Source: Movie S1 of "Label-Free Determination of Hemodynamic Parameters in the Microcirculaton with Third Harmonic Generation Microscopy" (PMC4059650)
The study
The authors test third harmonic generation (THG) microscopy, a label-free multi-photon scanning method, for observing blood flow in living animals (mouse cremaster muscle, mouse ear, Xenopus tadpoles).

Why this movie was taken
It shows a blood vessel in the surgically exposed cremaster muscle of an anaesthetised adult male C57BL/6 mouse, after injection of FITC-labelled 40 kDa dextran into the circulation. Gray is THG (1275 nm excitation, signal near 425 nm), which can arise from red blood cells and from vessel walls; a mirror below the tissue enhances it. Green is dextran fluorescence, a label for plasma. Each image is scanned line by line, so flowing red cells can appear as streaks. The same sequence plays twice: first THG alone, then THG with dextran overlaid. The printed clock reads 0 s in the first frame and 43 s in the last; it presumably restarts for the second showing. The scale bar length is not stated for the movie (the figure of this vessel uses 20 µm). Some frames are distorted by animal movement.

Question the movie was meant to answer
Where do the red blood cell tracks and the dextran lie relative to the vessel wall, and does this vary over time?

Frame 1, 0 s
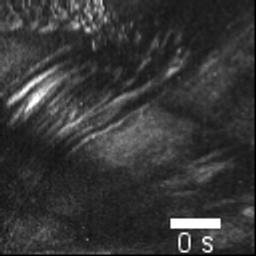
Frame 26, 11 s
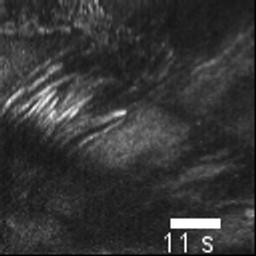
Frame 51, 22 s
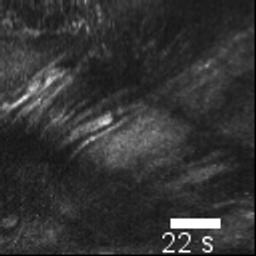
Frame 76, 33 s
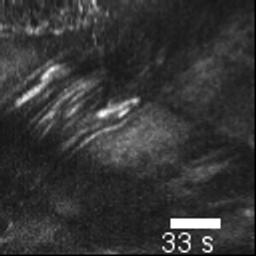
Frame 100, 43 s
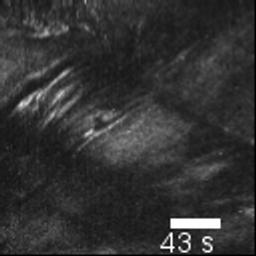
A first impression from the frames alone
Tracks at the side-channel mouth tilt opposite to those in the main vessel, so the scan sense could tell a confluence from a bifurcation. Seen: streaks where the second channel opens past the wedge tip are nearly upright and often lean opposite to the main-vessel tracks (for example 22, 32, 28 s); the lean recurs across scans. Inference: if tilt follows the sign of velocity relative to the slow scan, as proposed in the first finding, the two arms beside the wedge have opposite velocity components along the scan line. One slow-scan sense would make both arms feed the segment beyond the junction (a venular confluence); the opposite sense would make that segment feed both (an arteriolar bifurcation). Flow direction and vessel type, left unknown in the notes, may therefore be recoverable from existing data. The mouth is blurred and curved, so confidence is moderate to low.

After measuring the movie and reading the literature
Red-cell streaks lean backwards at a vessel branch
In about 80 of 100 scans of one mouse vessel, red-cell streaks in a narrow patch at a side branch lean slightly the opposite way to the main vessel; the paper gives the scan direction, but flow in the branch remains unproven.

A side vessel opens past a tissue wedge into a larger vessel. The first reader saw streaks at its mouth leaning opposite to those in the main vessel, and proposed that the scan sense would distinguish a confluence from a bifurcation. The deciding tests, reversing the slow scan or line-scanning each arm, cannot be run on this file, and there is no second movie.

The lean is there, but it is small and local. In a patch 10-12 um wide it is about +6 degrees from upright, in 78 of 100 scans, 82 of 100 after removal of static-image motion, and 82 of 100 by an autocorrelation test in which the main vessel scores 0 of 100. The objects do not repeat between scans, so they move. Against a wider claim, the side channel scores 21 of 100, the region just beyond the mouth 34 of 100, the right part of the mouth loses significance after regression, and THG-subtracted dextran is weak, 62 of 100 in the core strip and 50 of 100 in the mouth core.

The scan sense is in the paper: lines run downwards and are added leftwards. Wall motion in the movie gives moderate support, but THG streak angle does not, and a long dead time would weaken it. The principle is also there: Fig 1a shows a branch with arrows and differently tilted tracks, and Fig 1b,c show long cells with the scan and short cells against it.

Given that sense, a moving-cell model clearly assigns left-down flow to the main lumen and, less sharply, to the upper-right lumen. This is inference. At the mouth the model prefers upward over downward flow, residual 0.35 against 0.57-0.60, as the reader's tilt rule says. But left-up flow, which would be a bifurcation, and right-up flow tie, the fit is poor, and the side arm itself is not resolved. A bifurcation would need over 1 mm/s at the mouth beside a few tenths in the feeding lumen, and no clear pulse was found. I put bifurcation at about 55%, confluence at 30% and other flow at 15%.

A caution that elongated cells could reverse the lean holds in simulation, but the mouth fit does not prefer it and most cells in Fig 1c do not show it.

So the idea is sound in principle and already in the source. Its application here gives a lean towards bifurcation, not an answer. Fig 5 and the movie legend do not discuss the mouth. What is left as new is small.

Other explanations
(a) Diverging branch (arteriolar), about 55%. For: mouth fits upward flow; vessel wall gives THG, which the paper links to elastic lamina in many arterioles. Against: needs 1.2-1.6 mm/s at the mouth beside a few tenths of mm/s in the feeding lumen; right-up flow fits equally; no clear pulse in streak angle in either channel.
(b) Confluence (venular), about 30%. For: side streaks are short and upright, as Fig 1c shows for flow against the scan; slow right-down flow is among acceptable side-arm fits (0.12 v best 0.09). Against: right-down flow fits the mouth worse (0.60 v 0.35), even when elongated cells are allowed.
(c) Moving static edge of the channel wall, about 10% for the core, higher for the right part. For: a backslash edge borders the mouth; the right part and G-R dextran fade on regression. Against: mouth A persists in 82/100.
(d) Line noise or compression, under 5%: background is near zero or slightly opposite.
(e) Recirculation or out-of-plane flow at the wedge: untested.

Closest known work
PMC4059650 (source, opened): nearest; same principle, including a branch with arrows (Fig 1a). Left over: only its application to this junction, which is not decisive. PMC6610068 (opened, passages): equations for apparent RBC size and velocity with scanning along or against flow; line scans, no branch topology. PMC9022085 (opened, passages): line-scan algorithms with a sign for scan direction. PMC3684769 and PMC3383695 seen as search abstracts only. Six searches do not establish absence.

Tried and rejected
Fixed structure (residuals do not repeat). Static-edge motion (core survives, right part does not). Pulse in streak angle as an arteriole test: a weak 2.86 Hz tone in dextran angle only, shared with wall motion; no vessel-type call. Elongated cells as cause of the mouth lean: possible in simulation, not preferred in fitting; my first draft gave it too much weight. Flux balance: too dependent on focal plane and cropped side arm. Pixel measurement of Fig 1c: file not in sandbox.

